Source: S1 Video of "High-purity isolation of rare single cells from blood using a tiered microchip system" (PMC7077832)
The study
The authors bind antibody-coated magnetic beads (1 µm; anti-EpCAM and anti-HLA-G) to rare target cells in blood, collect the cells on a first porous chip, then pass them to a second silicon "well chip" for individual pick-up by micropipette. The model cells are JEG3, a human choriocarcinoma line standing in for circulating fetal trophoblasts.

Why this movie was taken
It shows the well chip in use, with a magnet under the chip moved by hand and deliberately slowly; the magnet pulls downward and sideways. The view appears to be bright field, from above, single panel, with no fluorescent marker. The round spots in regular arrays are wells (20 µm deep); smaller wells are on the left, larger on the right. The chip has 15, 20, 30 and 60 µm wells, increasing downstream; which two sizes are seen is not stated. Cells, presumably bead-labelled JEG3, are present singly and in clusters. J1 and J2 are marks on the chip. Described as real time; no clock or scale bar.

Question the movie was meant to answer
How do single cells and clusters behave on the well chip when the magnet beneath is moved?

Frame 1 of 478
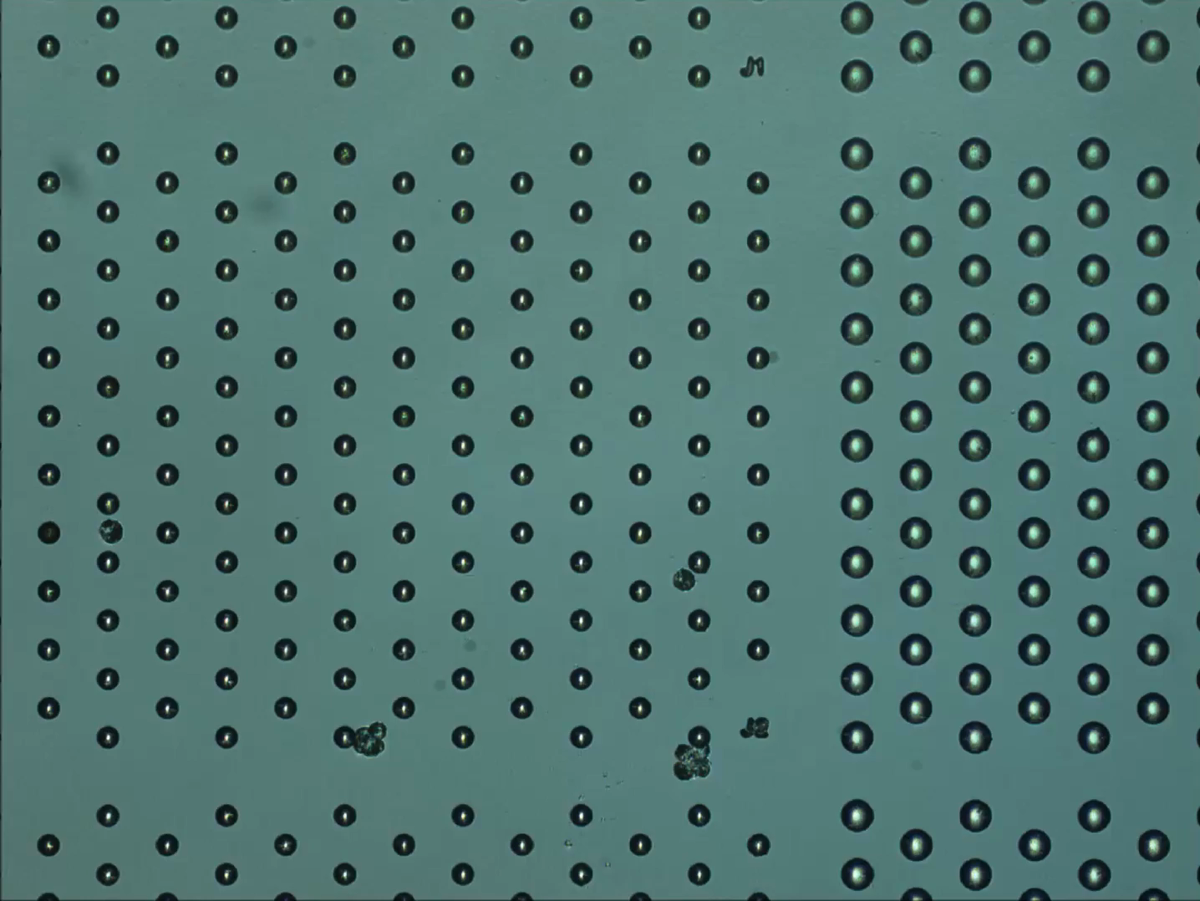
The system is a set of rounded tumour cells, presumably JEG3, carrying magnetic beads that turn an outside magnet into a handle on each cell. JEG3 is a trophoblast-derived line, and the anti-EpCAM and anti-HLA-G antibodies tie 1 µm beads to proteins on its surface. The pull on a cell should grow with its bead load and the field gradient, opposed by fluid drag and by friction or adhesion at the chip. Any travel over seconds should therefore be passive, since crawling is far slower.

At least two single cells and two compact clusters of several cells lie among or beside the smaller wells. The singles are round, as expected of detached cells under cortical tension, and their dark, grainy surfaces fit a bead coat, though single beads are not resolved. Cell outlines remain distinct within the clusters, which are probably held by cell–cell adhesion, perhaps with beads bridging neighbours. Single cells are about as wide as a small well, whereas the clusters are clearly wider. One well at the far left lacks the usual bright centre and may already hold a cell.

The moving magnet will test whether its downward pull seats single cells while clusters, too wide to enter, slide on toward larger wells. One frame cannot show motion.

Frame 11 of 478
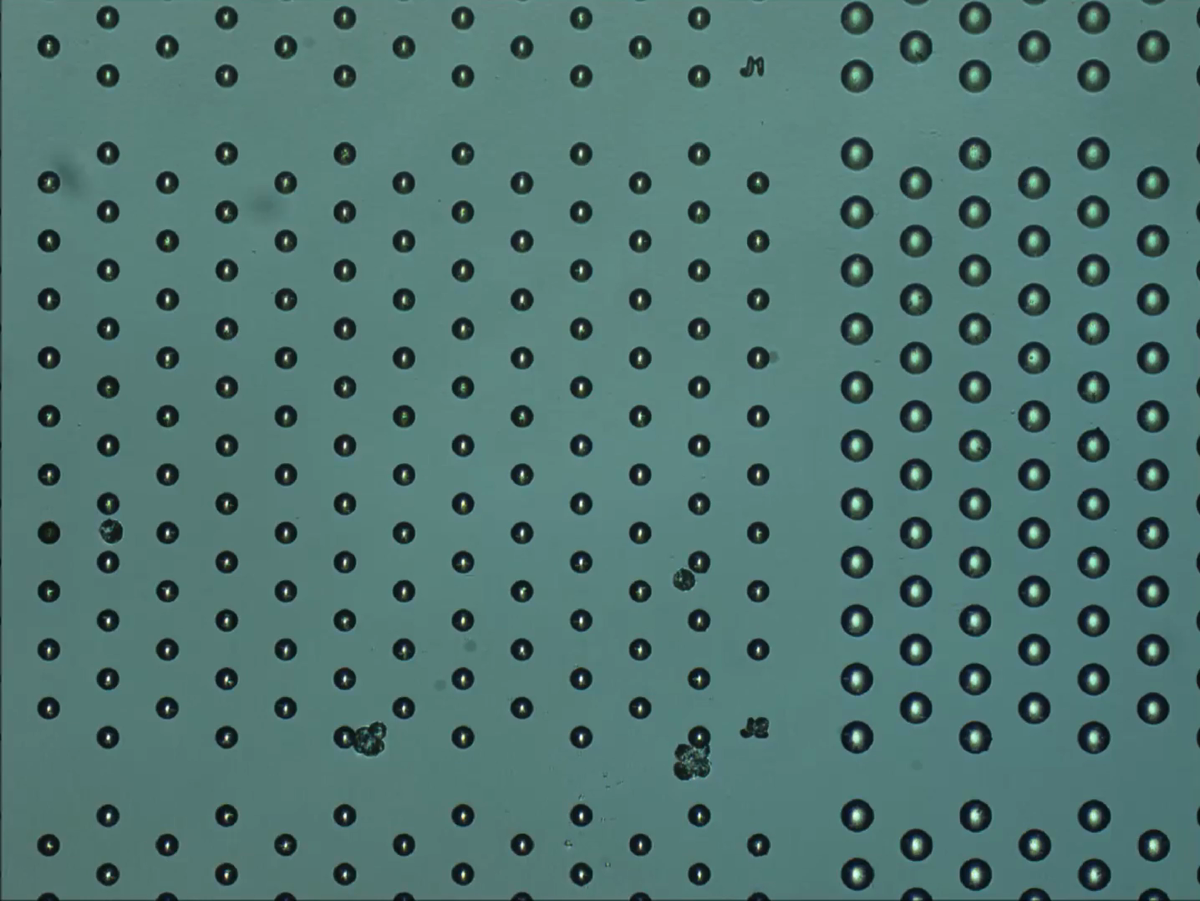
The cells are at rest: both single cells and both clusters keep their positions against neighbouring wells, and the clusters keep the same cell arrangement. For suspended cells in moving liquid some drift would be expected, so this stillness suggests that they rest on the chip with little flow over them. Either the magnet has not yet moved, or its sideways pull is still too weak to overcome friction and any adhesion at the surface. A downward pull probably adds to that friction by pressing the beaded cells onto the chip, but these frames cannot separate magnetic holding from simple settling.

The singles remain beside wells rather than in them, so a downward force alone does not seat a cell that is off the opening; it must first be carried over one. The dark far-left well is also unchanged, leaving its possible occupant unconfirmed. The interval is only ten frames, probably under a second or so, and serves as a baseline for later motion.

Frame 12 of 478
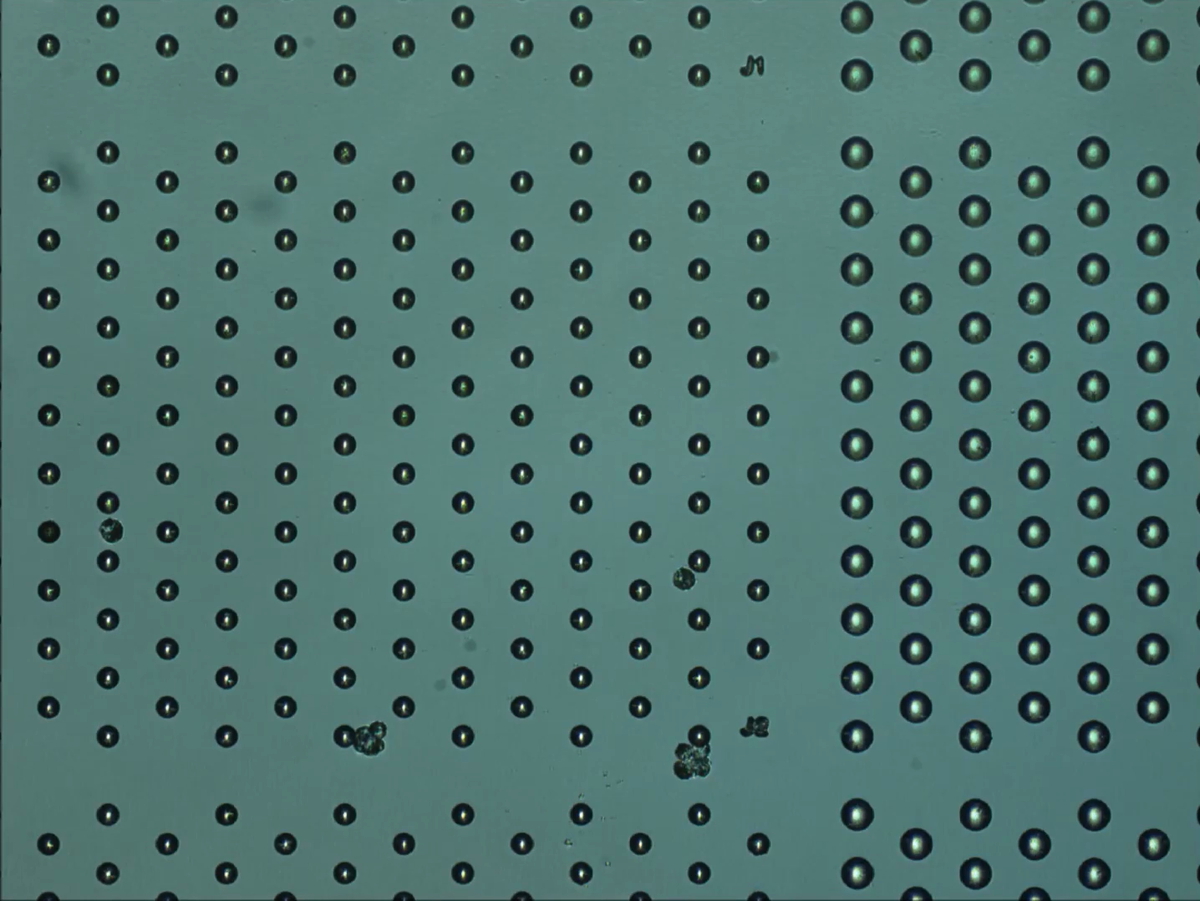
The beaded cells are still at rest on the chip: both singles and both clusters keep their places beside the same wells, and the clusters keep their cell arrangement. The cells and wells shift together by a very small amount, so this is a nudge of the chip or camera, perhaps from the hand moving the magnet, and not magnetic transport.

If the chip itself moved, the cells followed it without measurable slip, which fits cells resting on the surface under gravity, magnetic pull or weak adhesion. The test is weak, because the shift is tiny and liquid close to the chip would move with it. One frame step is also too short to show slow dragging. No cell has entered a well, and the dark far-left well is unchanged.

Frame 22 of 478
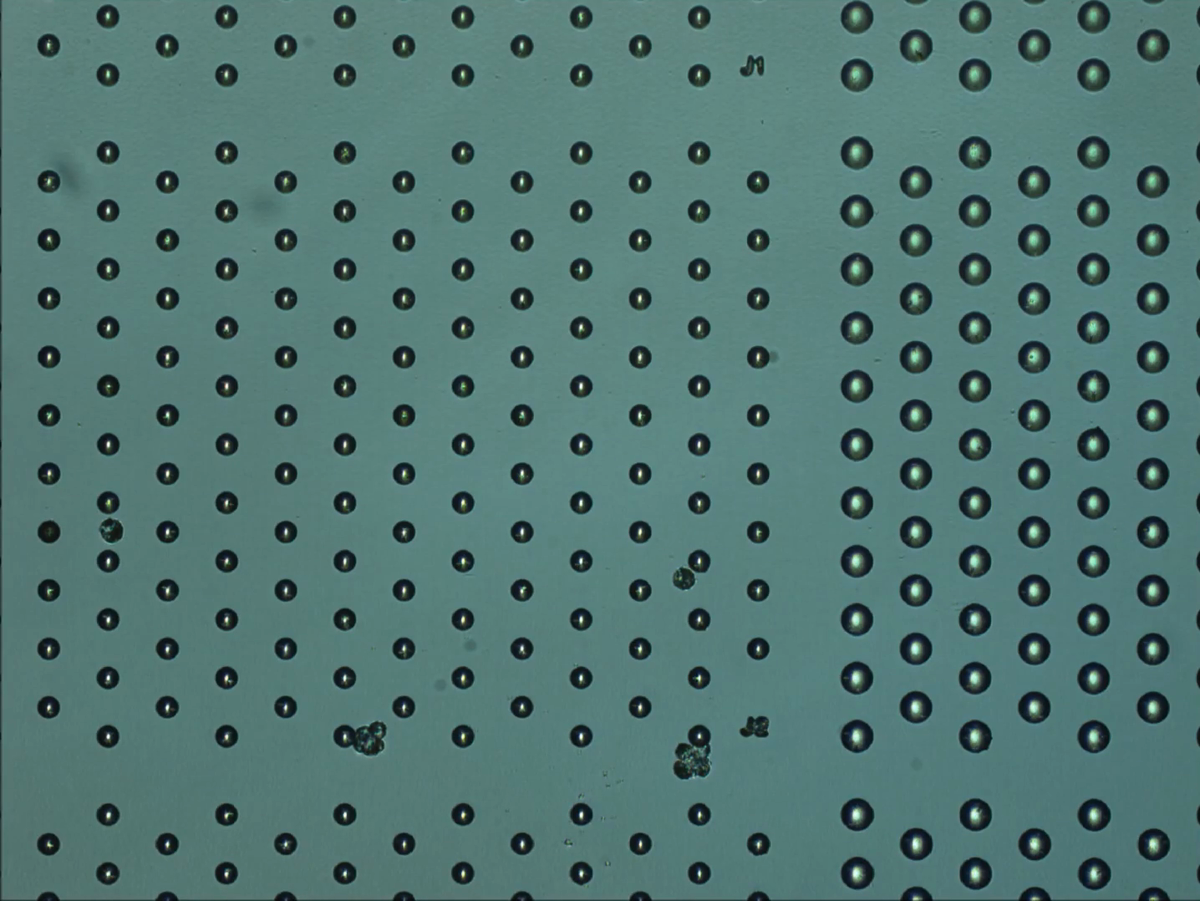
The beaded cells remain parked on the chip. Both singles and both clusters keep their places beside the same wells, with no creep toward the larger wells, and the clusters hold the same cell arrangement. The slight shift noted earlier has not grown into movement of cells relative to wells, so any sideways magnetic pull is still absent or below what friction and adhesion can resist.

Stillness alone does not prove that the cells are stuck. Cells this large diffuse very little by Brownian motion, so a settled cell in quiet liquid would also stay put. Singles and clusters behave alike so far, giving no sign yet that bead load or size affects how easily they move. The single cells' rounded outlines are also unchanged, with no visible spreading onto the chip, although this interval is probably too short for spreading to show.

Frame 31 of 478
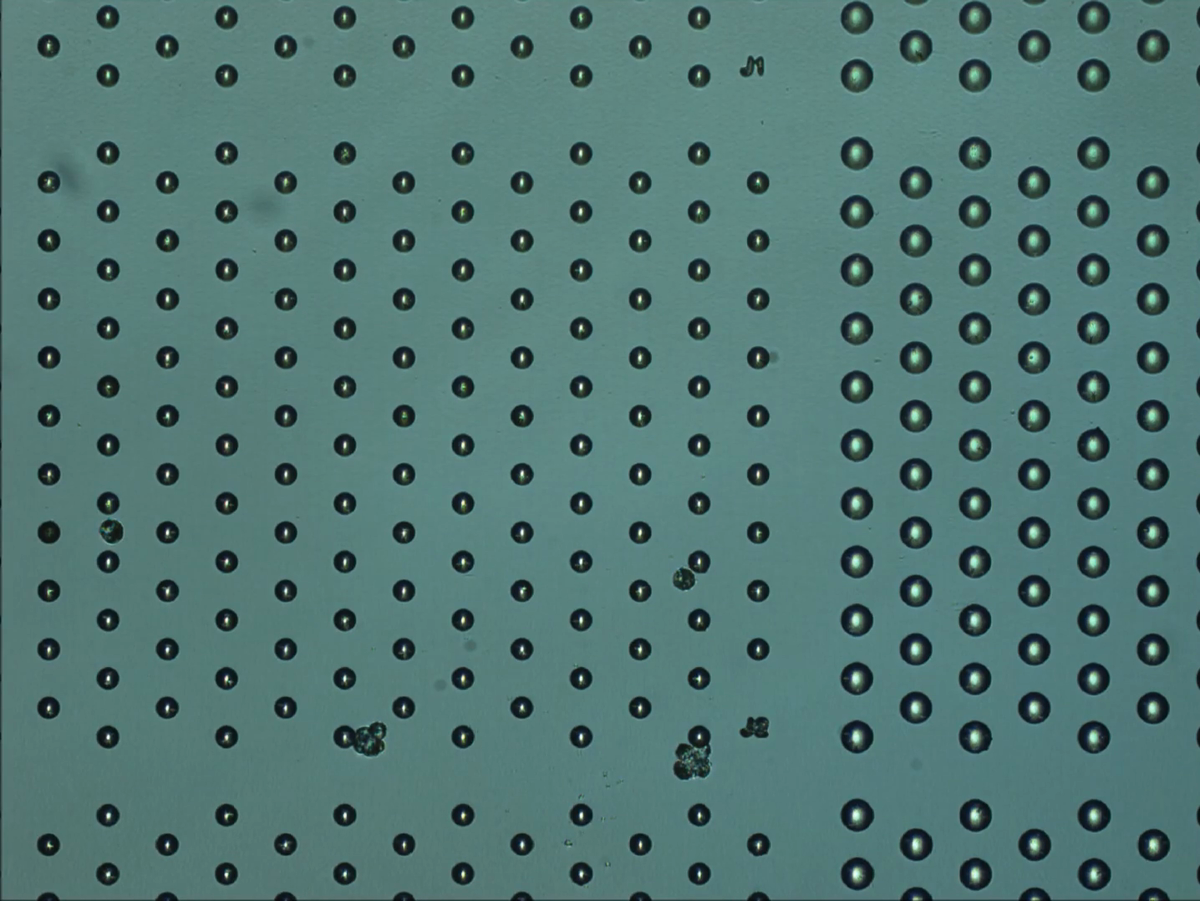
The beaded cells stay parked on the chip: neither the singles nor the clusters advance toward the larger wells, and none drops into a well. Cells and wells again shift together by a tiny amount, so this is movement of chip or camera and gives no evidence of magnetic transport. The magnet's sideways pull therefore remains absent or too weak to free any of them.

The resting places hint at one possible hold. Both clusters and the single cell nearer the larger wells lie against a well rim, where an edge could catch a beaded surface. The other single sits on the flat strip between two wells and is just as still, so rim contact is not needed to explain the rest. The clusters' cell arrangement is unchanged, but without visible loading this does not test how strongly their cells are joined.

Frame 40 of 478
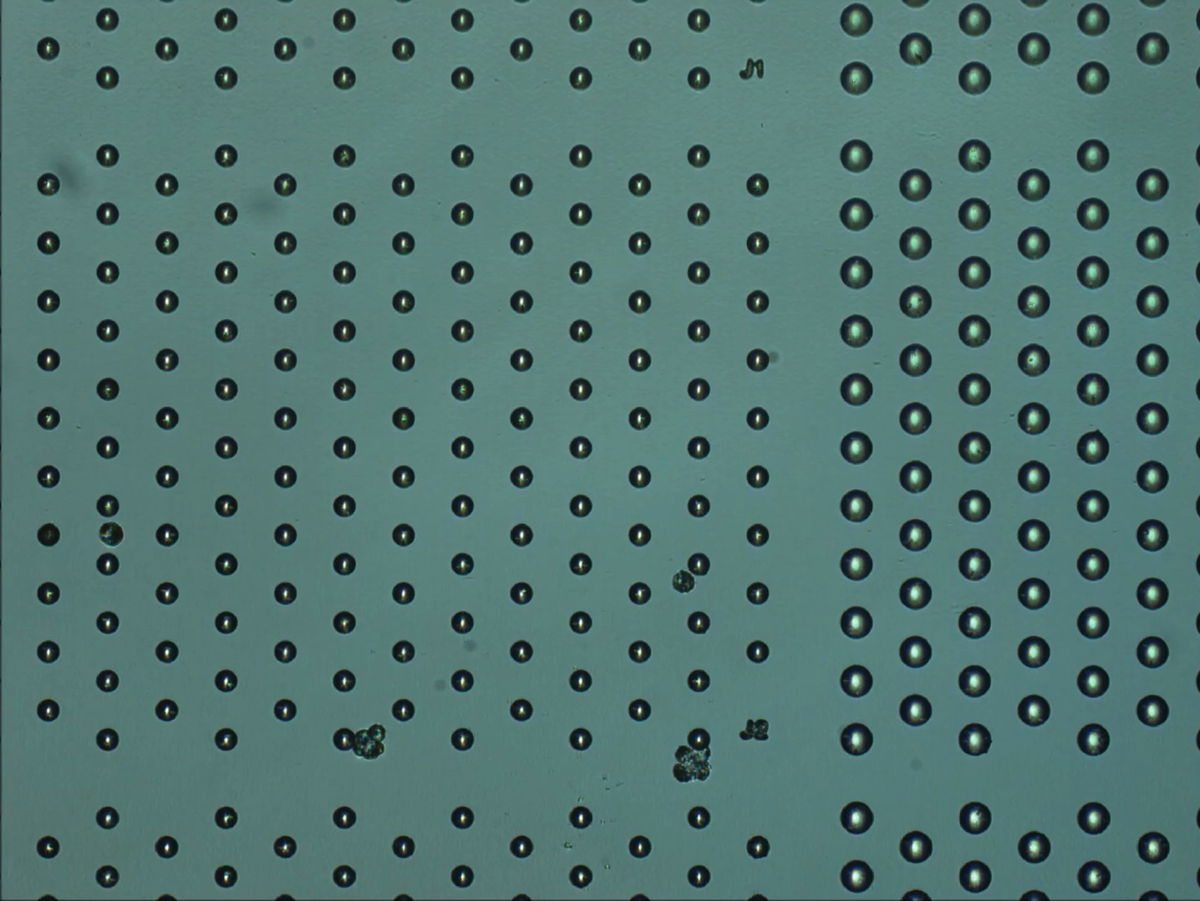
The far-left single probably begins to turn in place, while both singles and both clusters keep their places beside the same wells. Late in the interval cells and wells jog together by a small amount without measurable slip, so no sideways magnetic transport has begun. The jog alone still cannot separate weight, magnetic pull and adhesion as the hold.

At the last frame the surface pattern of this single, which sits on the flat strip, is rotated by about 24 degrees while its centre stays put. The other single went through the same jog with no turn and the clusters stay essentially unturned, so the jog, blur or compression do not readily explain it. A round cell could turn like this if a changing field tugged on an uneven bead coat, and turning would mean that it is not firmly stuck to the chip. One changed image is thin evidence for the cause, however, and the clusters keep their cell arrangement.

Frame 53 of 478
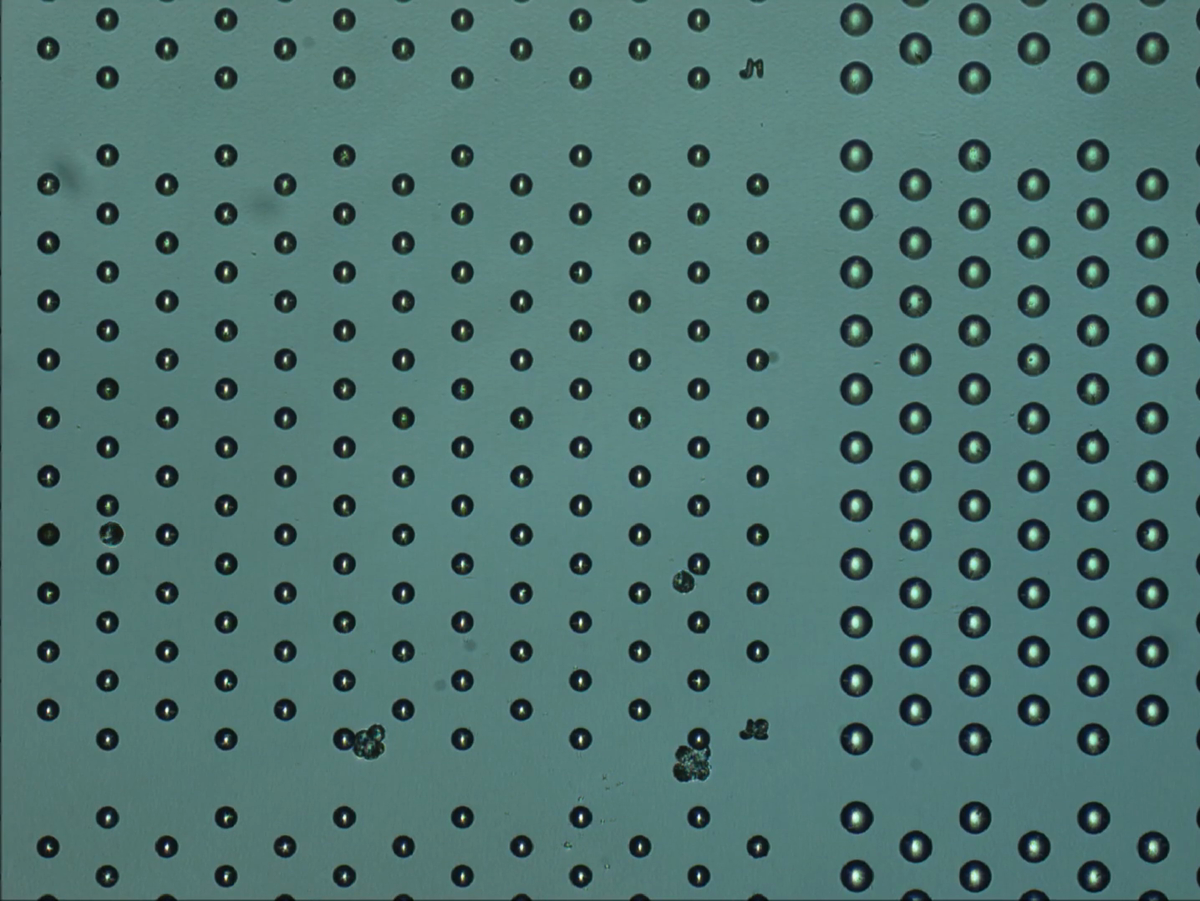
The far-left single keeps turning in place while the beaded cells remain parked. Its surface pattern rotates by a further 12 degrees or so in the same direction as before, with its centre almost fixed, so the earlier turn was not image noise and this cell is probably only lightly held. A magnet starting to move beneath an uneven bead coat would do this, although a gentle swirl of liquid at the chip is not excluded.

The other single turns very little and the clusters show no clear rearrangement. All four keep their places to within a few hundredths of a cell width, none enters a well, and none starts toward the larger ones. The sideways pull is therefore still absent or too weak to overcome the hold at the chip. Since transport has not begun, the movie does not yet show whether bead load, drag or contact area makes a single or a cluster easier to move.

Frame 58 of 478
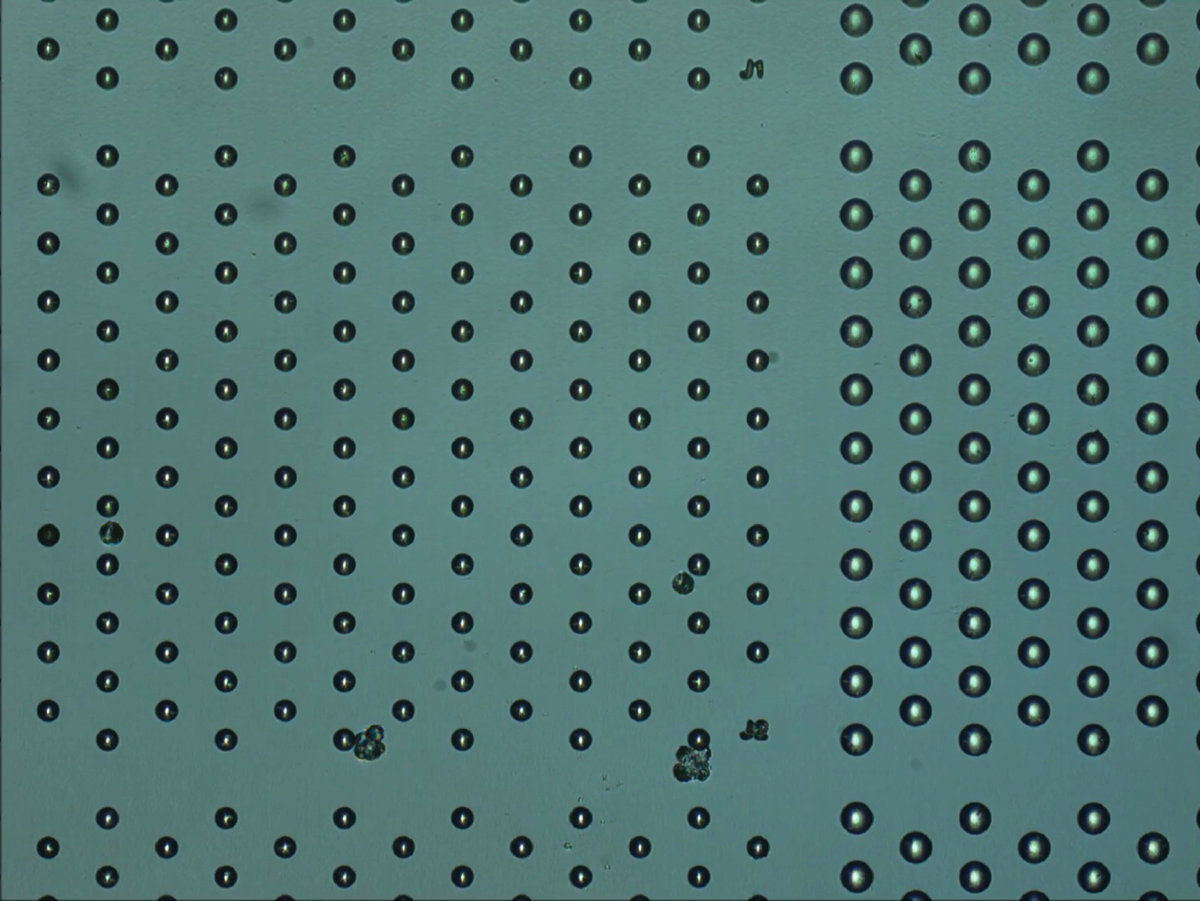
The beaded cells stir in place but still do not travel. The cluster farther from J2 tilts by about 6 degrees against its well rim, the single near the larger wells turns slightly and slips a few hundredths of a cell width away from J1, and the far-left single shifts by a similar amount toward J1. Nearby wells stay fixed, so these are movements of cells and not of the chip. None enters a well, and the sideways pull has not overcome the hold at the chip.

Slight rocking of this kind fits beads spread unevenly over the cells: an off-centre pull turns a cell before it slides, and beads in contact tend to line up with a changing field. It is probably an early sign that the magnet is moving. That the units shift in different directions suggests local turning about each contact rather than one common pull or flow. The clusters stay whole, with no cell leaving its neighbours, and the cluster nearest J2 shows no measurable change of place.

